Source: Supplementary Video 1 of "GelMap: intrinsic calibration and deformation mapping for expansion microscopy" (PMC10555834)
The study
The authors put a fluorescent protein grid on coverslips. The grid is carried into the swellable gel used for expansion microscopy, where it serves as a ruler and a coordinate system for finding cells again.

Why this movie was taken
It follows one human U2OS cell live, then shows the same cell after fixation and expansion. Cells were synchronised with a double thymidine block to film mitosis. Left panel: spinning-disc imaging of YFP-H2B (blue, chromatin) and mCherry-tubulin (magenta; the caption says mCherry-H2B, but the label and text say tubulin). The interval is 30 s in the caption, 60 s in the methods. The cell was fixed on the stage during division. Right panel, black at first: the cell after roughly tenfold expansion (TREx), with maleimide total-protein stain (grey) and DAPI (DNA, apparently the blue), including a maximum projection, a boxed zoom and line profiles. Scale bars: 10 µm live; 5 µm and 1 µm (zoom) expanded, given in pre-expansion sizes.

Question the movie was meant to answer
How do chromatin and tubulin change in the living cell over time, and what structural detail can be seen in the same cell after expansion?

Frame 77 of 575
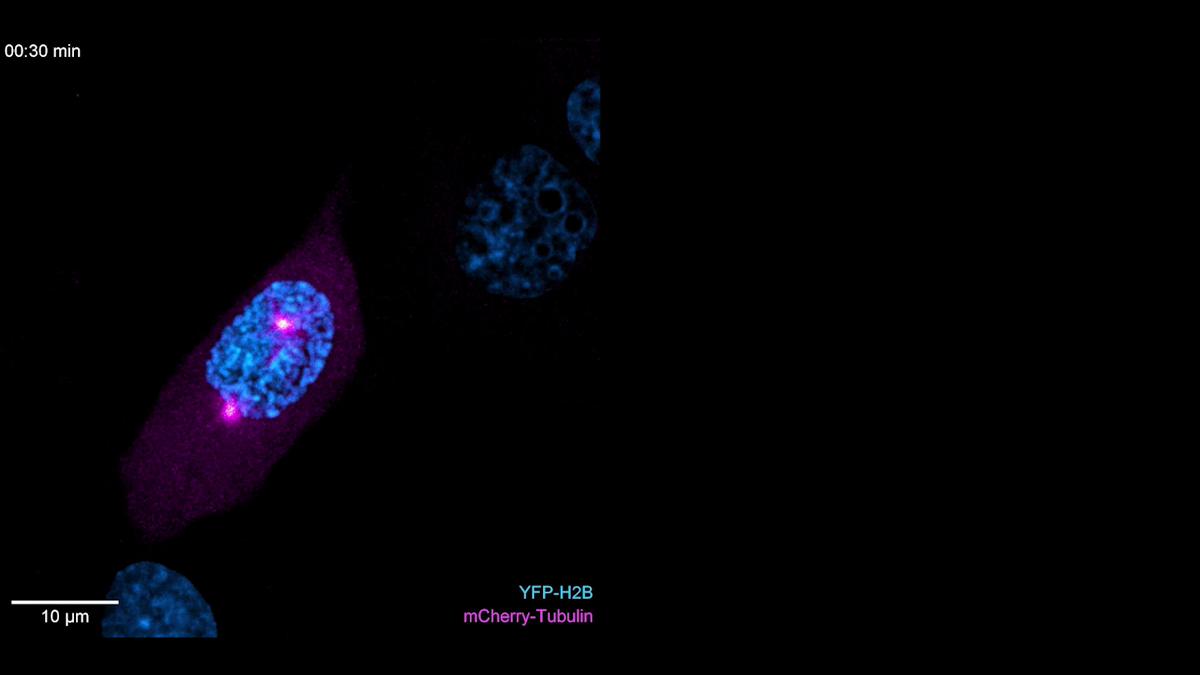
This human U2OS cell is preparing to divide: it is packing its duplicated DNA into chromosomes and building the machine that will separate them. H2B, a histone, marks the chromatin, and tubulin marks the microtubules. Normally, condensin compacts the chromatin while the two centrosomes recruit γ-tubulin, nucleate more microtubules and are pushed apart, largely by the motor Eg5. Once the nuclear envelope breaks down, microtubules capture kinetochores and form a bipolar spindle. The experiment follows this live, then fixes and expands the same cell to look for finer structure at a known moment of division.

The cell is now in prophase, probably late. Its chromatin has condensed into thick, separate threads and shows no obvious nucleoli, whereas a neighbouring interphase nucleus keeps round, chromatin-rimmed voids that are probably nucleoli. Tubulin is concentrated at two bright centrosomes already about 10 µm apart, one at the nuclear edge and the other apparently above or below the nucleus, with the remainder diffuse in the cytoplasm and weaker over much of the nucleus. The chromatin still fills a smooth oval, so the envelope is probably intact, though neither marker labels it directly. The cell body remains elongated, so mitotic rounding is incomplete. The neighbours show little tubulin signal, probably because they express little of the reporter.

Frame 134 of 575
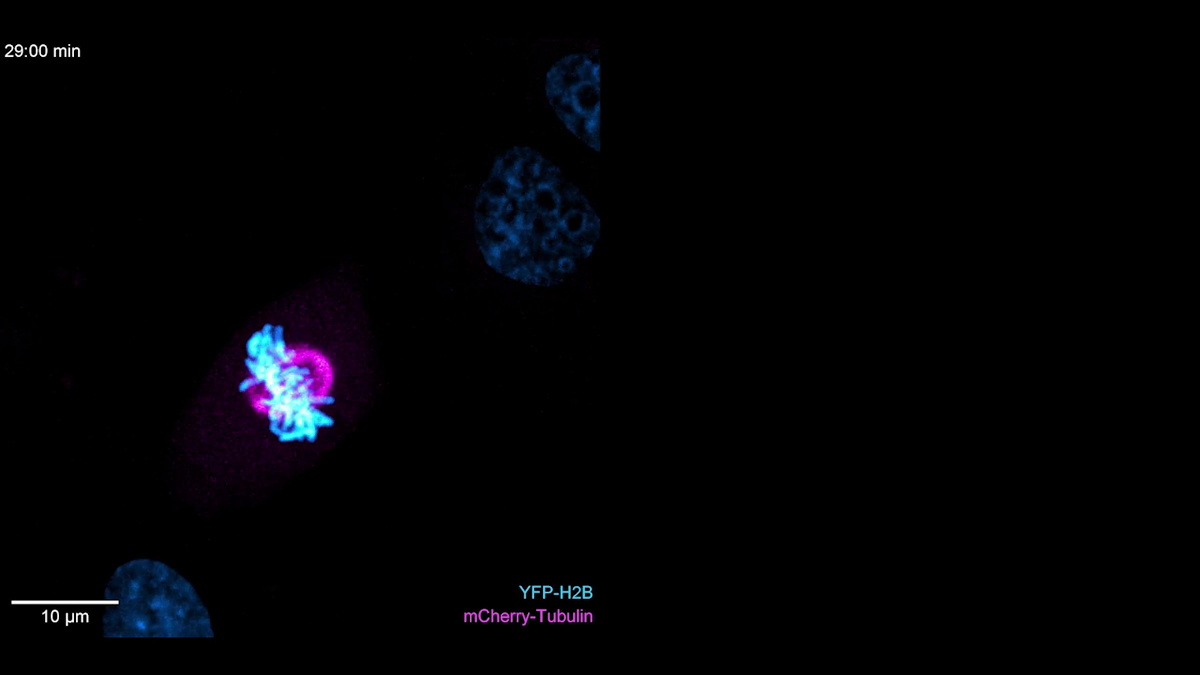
The cell has passed through prometaphase and is gathering its chromosomes at the spindle equator. The envelope probably broke down between about 5 and 7 minutes: the tubulin-poor nuclear interior filled in, the chromatin lost its smooth oval outline, and microtubules ran from both centrosomes in among the chromosomes. Microtubules could then capture kinetochores, while motors such as dynein and CENP-E probably carried chromosomes inward. The centrosomes first moved further apart, from about 10 to 12 µm by 5 to 6 minutes. They then closed quickly to about 7 µm by 10 minutes as microtubules joined them across the chromosomes, and extended again into a bipolar spindle roughly 10 µm long by 14 to 18 minutes. So outward sliding probably dominated until envelope breakdown, then briefly lost to inward pull.

By 14:30 the chromosomes surrounded this spindle with arms splayed outward, consistent with polar ejection forces. They now form a ragged plate roughly 11 µm long, with arms still projecting. No sister sets have separated, so the spindle checkpoint may still be restraining APC/C. The spindle now measures only about 8.5 µm and one half looks rounded and lacks a sharp pole, possibly because it has tilted. Diffuse tubulin looks weaker early on, perhaps through incorporation into the spindle, cell-shape change or bleaching, but the display scaling may also have changed.

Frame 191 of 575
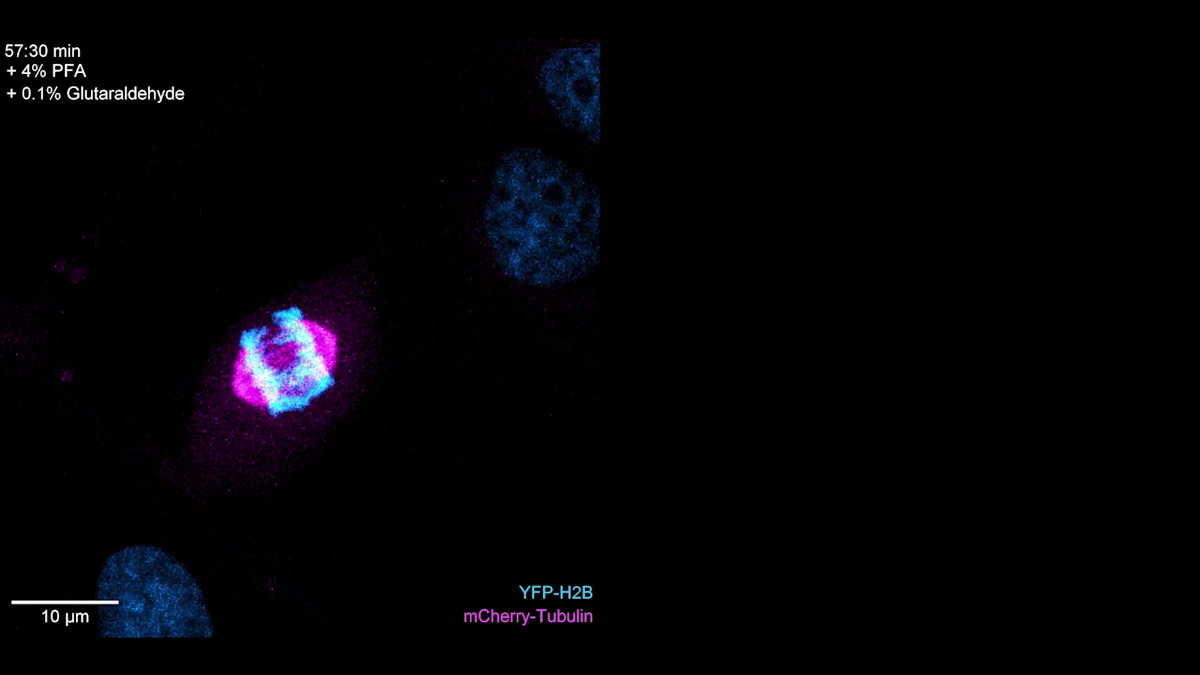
The cell finished aligning its chromosomes, entered anaphase, and was fixed three to four minutes into it. Between 29:00 and 38:30 the ragged plate tightened into a compact metaphase bar as most projecting arms drew in. At about 39:30 to 40:00 H2B split into two sets, which moved apart at about 1.3 µm per minute to 5 µm at 42:30. Once the spindle checkpoint is satisfied, APC/C normally triggers securin and cyclin B destruction, freeing separase to cut cohesin.

The spindle lengthened at the same time, from about 8.5 to 11 µm, and its rounded ends sharpened into poles. Each chromatid set also ended roughly 1 µm closer to its pole than the plate had been. Spindle elongation therefore probably contributed more than kinetochore-fibre shortening, although a spindle levelling out of a tilt would look similar. Tubulin persists between the sets as fine streaks along the spindle axis, probably midzone microtubules. Chromatin still spans the gap along one edge; it could be trailing arms, lagging chromatids or overlap in depth. No cleavage furrow is visible.

Formaldehyde and glutaraldehyde are marked as added from 43:00. The sets stop 5.1 µm apart at that time point and stay there, so fixation halted the cell in mid-anaphase. The tubulin signal jumps throughout the cell at that moment, probably from a change in display or fluorescence rather than new polymer, and the growing graininess probably reflects weaker fluorescence.

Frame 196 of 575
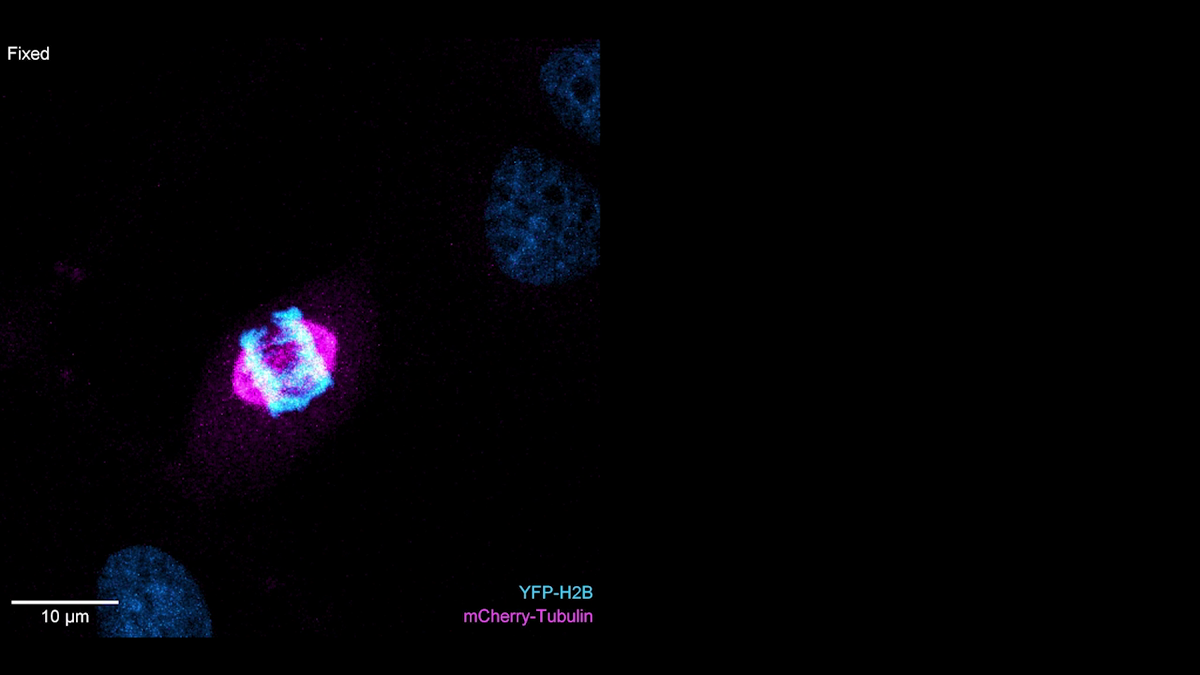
The cell is now a chemically preserved early anaphase, and nothing moves over the final two minutes or into the image labelled "Fixed". The two H2B-marked chromatid sets keep their 5 µm spacing, chromatin still closes one edge of the gap, and tubulin stays at both poles and between the sets. Before fixative was added these sets were parting by more than a micrometre per minute, and a cell left alive for 16 more minutes would usually be furrowing or reforming nuclei. The stillness is therefore the work of the aldehydes and not a pause in anaphase.

The spindle also keeps its shape. In HeLa cells, formaldehyde alone can take over an hour to immobilise soluble protein, whereas glutaraldehyde does so within about four minutes and retains more of it, although at 1 to 2% (PMC6288139) and not the 0.1% used here. The glutaraldehyde probably helped lock the tubulin lattice before the polymer could disassemble. Structure seen after expansion should thus report this early-anaphase state, although loose cytoplasmic protein could have shifted and live imaging at this resolution cannot exclude finer fixation damage.

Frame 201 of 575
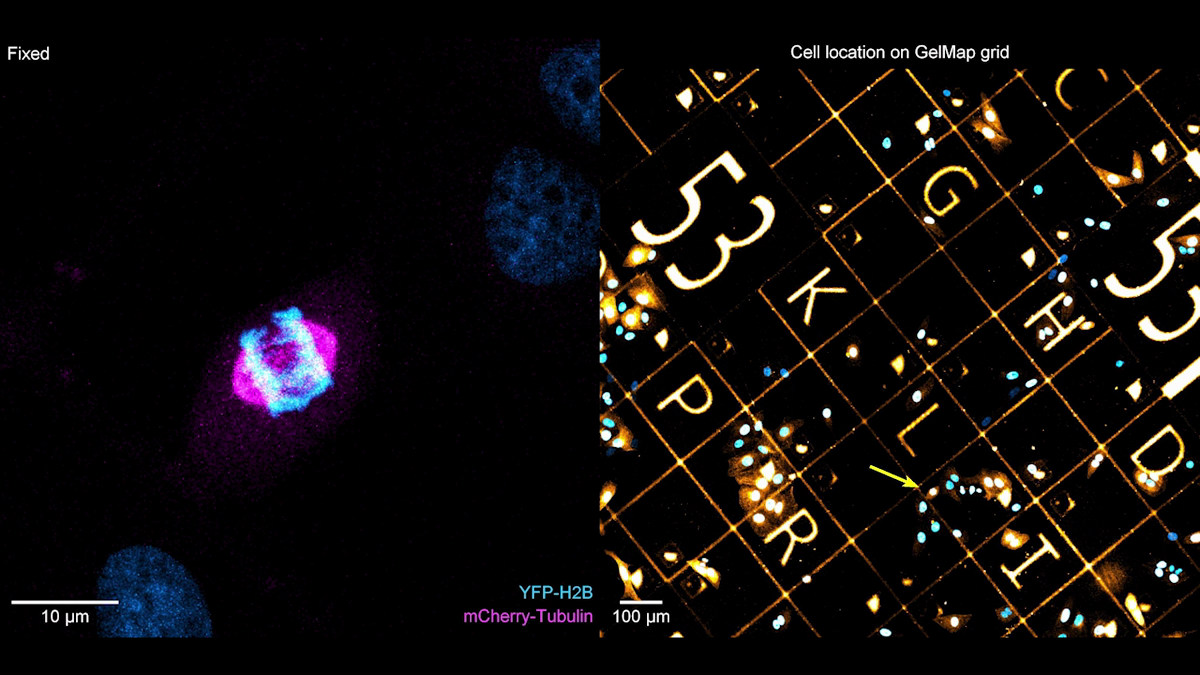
The preserved cell itself has not changed: both chromatid sets and the spindle keep the same early-anaphase arrangement. What is new is its place in the population. It lies beside a grid line near the "L", at the edge of a loose cluster in a sparse, patchy culture. Most cells there have compact oval nuclei typical of interphase, although this magnification could hide some mitoses. In human cells, anaphase lasts only minutes of a roughly day-long cycle, so even a synchronised culture holds few cells at this stage. Expansion would therefore be uninformative unless this exact cell could be found again, and grid squares, about 200 µm wide by this view's scale bar, narrow the search to a few cells.

Cytoplasmic signal varies widely, with some strongly labelled cells beside others showing only nuclei. If this channel includes mCherry-tubulin, which the panel does not state, that supports the earlier suggestion of uneven reporter expression. The repeated wedges without nuclei are probably printed grid marks.

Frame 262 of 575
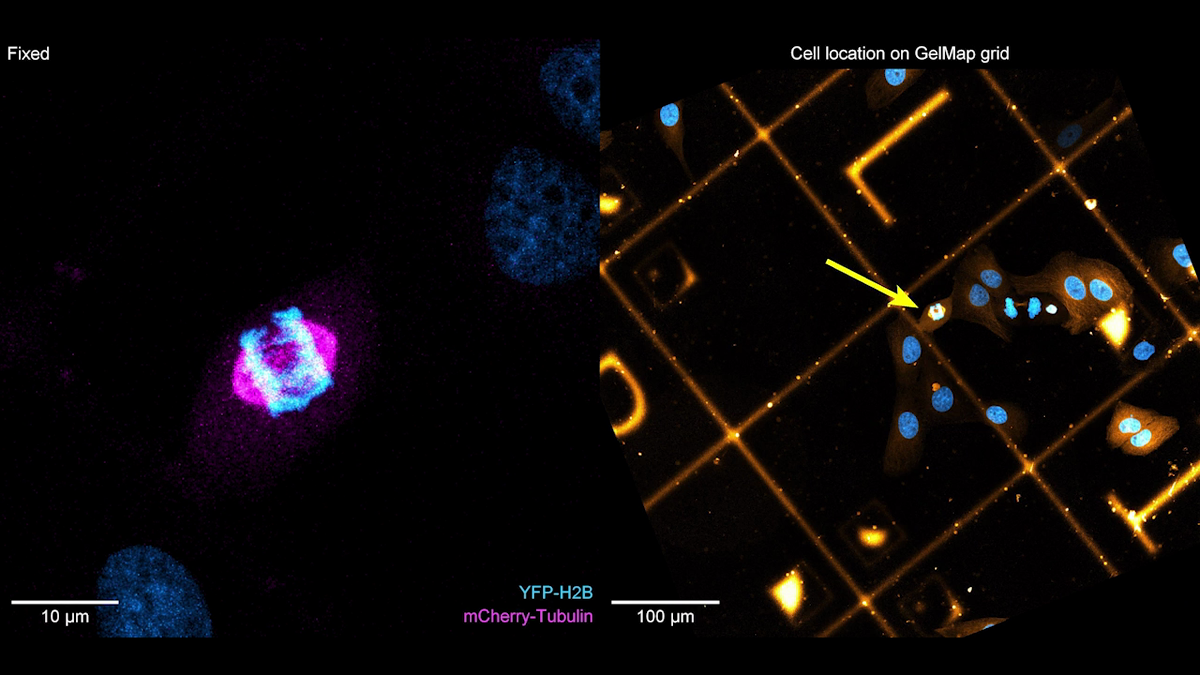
The preserved early-anaphase cell does not change, but the closer view shows that it was not dividing alone: a nearby cell, about 70 µm away by this view's scale bar, is further through mitosis. That cell's two condensed, ragged chromatin masses lie roughly 22 µm apart by the same bar. The live panel's scale would make that nearer 15 µm, still about three times the target's 5 µm. A short bright structure runs between the masses. This fits late anaphase or telophase, when antiparallel midzone microtubules are bundled by PRC1 and KIF4A and compacted as the furrow closes, though a furrow is not resolved here. The earlier suspicion of hidden mitoses was right.

Two neighbouring mitoses fit release from the thymidine block, with cells arriving minutes apart, although two cells are weak evidence. The small, dense chromatin body beside the pair could be a dying nucleus or another mitotic cell. Paired nuclei nearby may be recent daughters or binucleate cells. Faint cytoplasmic fibres in spread neighbours suggest interphase microtubules, supporting tubulin in this channel, which remains unstated.

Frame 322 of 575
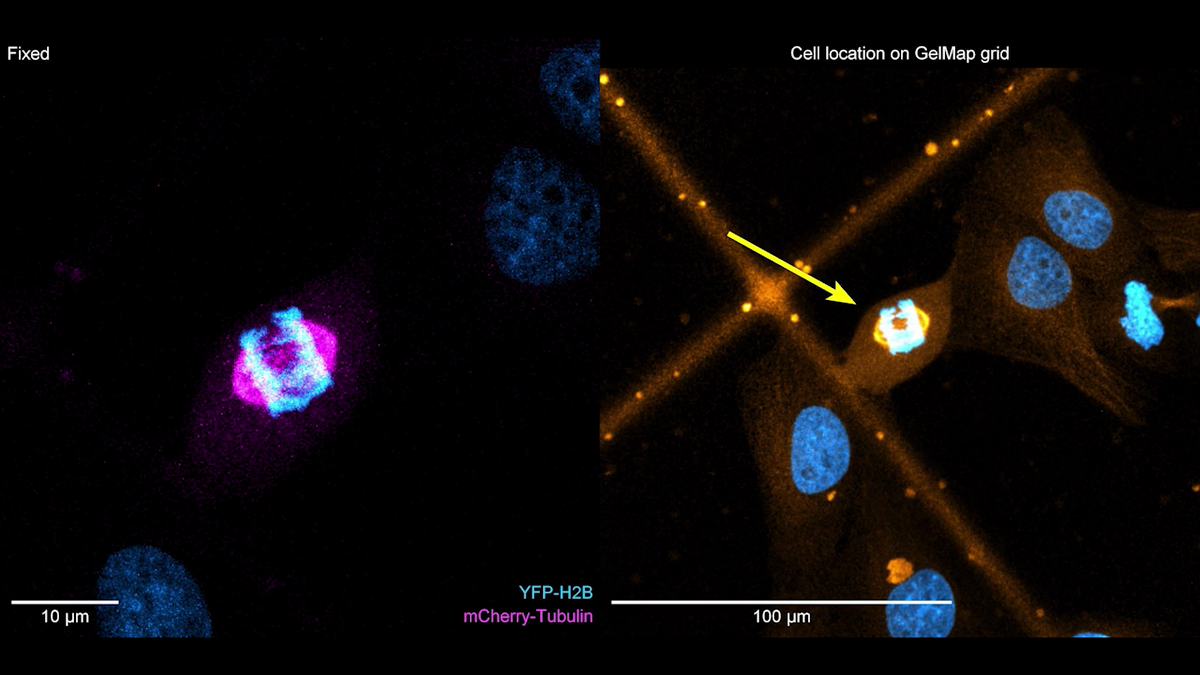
The preserved cell does not change, but the closer view shows how differently dividing and resting cells use their microtubules. The target's signal sits at both spindle poles and between the chromatid sets, as in the mCherry-tubulin image, so this channel almost certainly includes tubulin as well as the grid. The spread neighbour has faint fibres running along its tapering edge instead. At mitotic entry, CDK1-driven changes normally make microtubules shorter-lived and centrosomes more active, so tubulin moves from such a spread array into the spindle.

The target still tapers toward the neighbour, showing incomplete rounding, and has no furrow. Chromatin still frames the tubulin-filled gap, so a tilted or overlapping arrangement remains possible. The surrounding nuclei match the live field, confirming its identity.

Spindle, chromatin and cell spacing all measure about 1.5 times larger here than in the live image, pointing to mismatched scale bars rather than swelling.

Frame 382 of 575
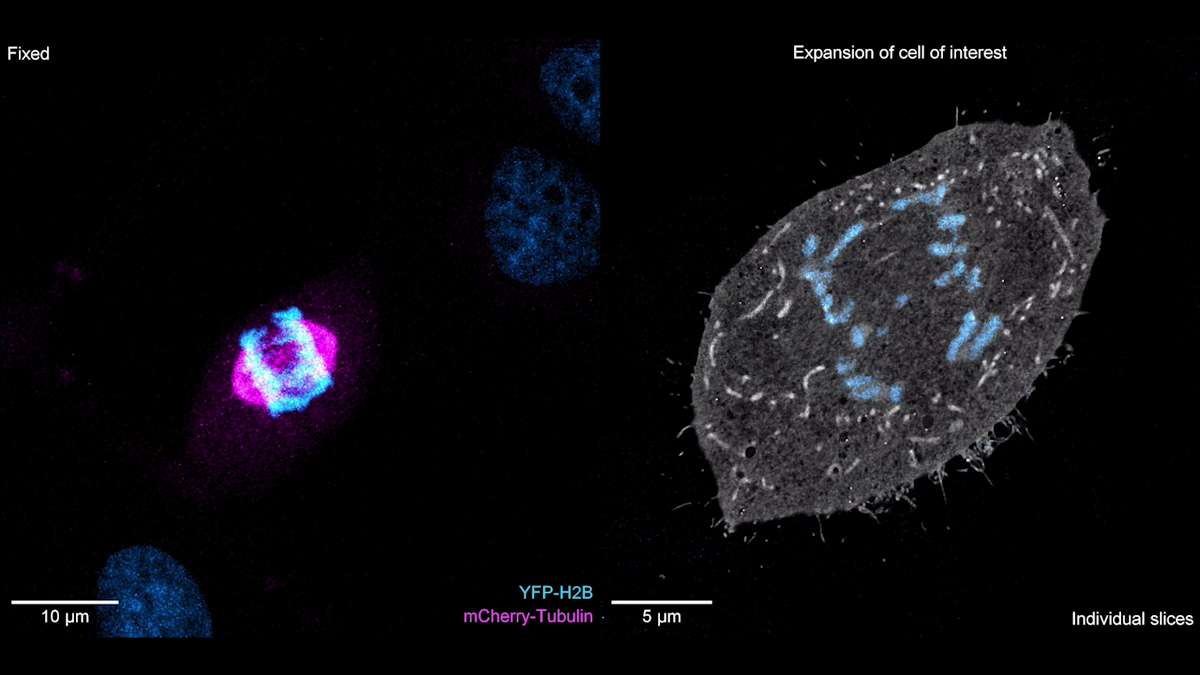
The preserved cell shows how early anaphase keeps organelles out of the spindle's way. With total protein stained, bright short rods and dots, almost certainly mitochondria, fill the cell periphery but are nearly absent between and behind the DAPI-marked chromatid sets. Volume electron microscopy of human RPE-1 cells likewise finds the mitotic spindle in a zone largely free of mitochondria and other membranes (PMC9066052). The short profiles could reflect CDK1- and Drp1-driven mitotic fission, but a thin slice also cuts long mitochondria into pieces, so their true length is unknown here.

The chromatids now resolve into separate arms roughly 0.5 to 0.8 µm wide. Several extend toward the gap, as expected when kinetochores lead and arms trail. The longest reach in from both sets along the edge that looked more open in the live image. At the edge that looked closed live, this slice holds only a short hook of DNA from one set, so that closure must lie mostly at other depths. A small DNA piece also lies within the gap; trailing arms are likely, but lagging chromatids remain possible. Faint streaks in the gap may be midzone bundles.

No furrow or nuclear envelope is evident. Fine surface projections are probably filopodia or retraction fibres. The sets lie about 6.2 µm apart, roughly a fifth more than live, which is closer agreement than the grid view gave.

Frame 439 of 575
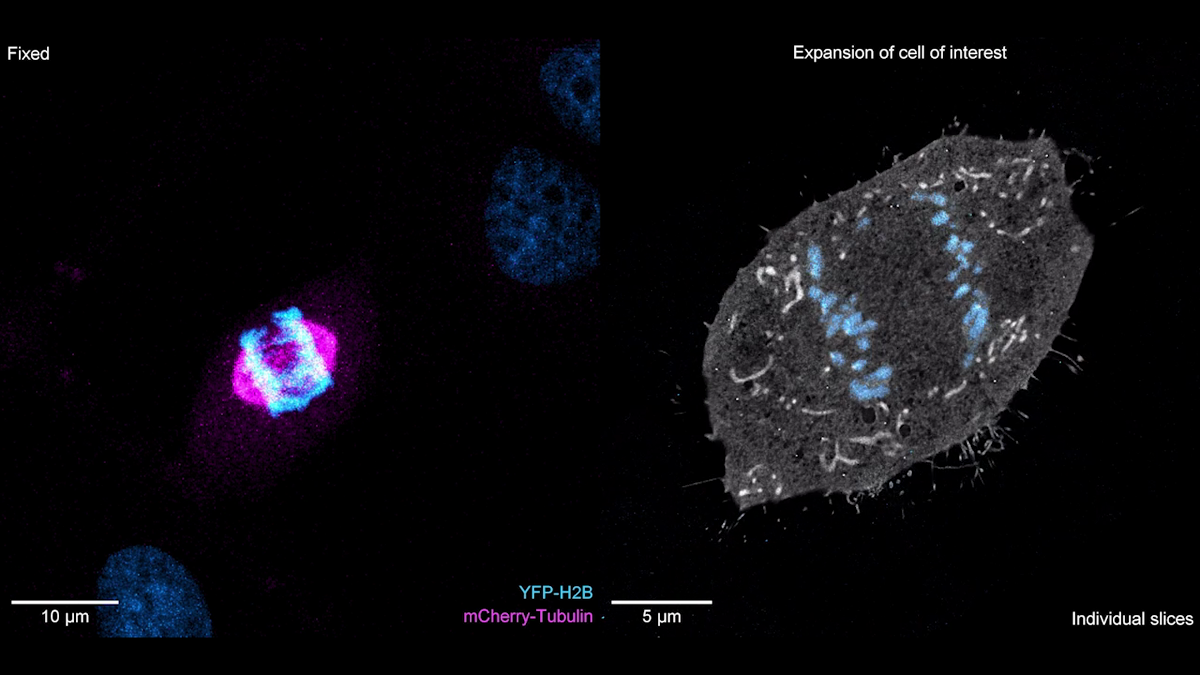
The preserved cell is not changing; stepping back and forth through one short stack of optical slices now shows that its two sister sets are separate, curved sheets of chromosomes at every depth sampled. In the current slice, near one end of that stack, the gap between them, roughly 5 to 6 µm, is almost free of DNA. Toward the other end, DAPI-marked arms reach into it, most of them 2 to 3 µm long and joined to a set. These are probably trailing arms, dragged behind their kinetochores. One short rod instead stays isolated in the gap through many successive slices. It points along the spindle axis at an arm of the farther set, so it is probably the tip of another trailing arm joined outside these slices, but a lagging chromatid is not excluded. Faint threads in the gap could be stretched arm tips or microtubule bundles.

Mitochondria stay out of the space between the sets at every level shown, so exclusion holds through this depth. They gather beside the outer ends of the chromatid sets and in the tapered cytoplasm. Some are curved tubules 2 to 3 µm long, so many short profiles are probably sectioned tubules. No furrow appears at any of these depths.

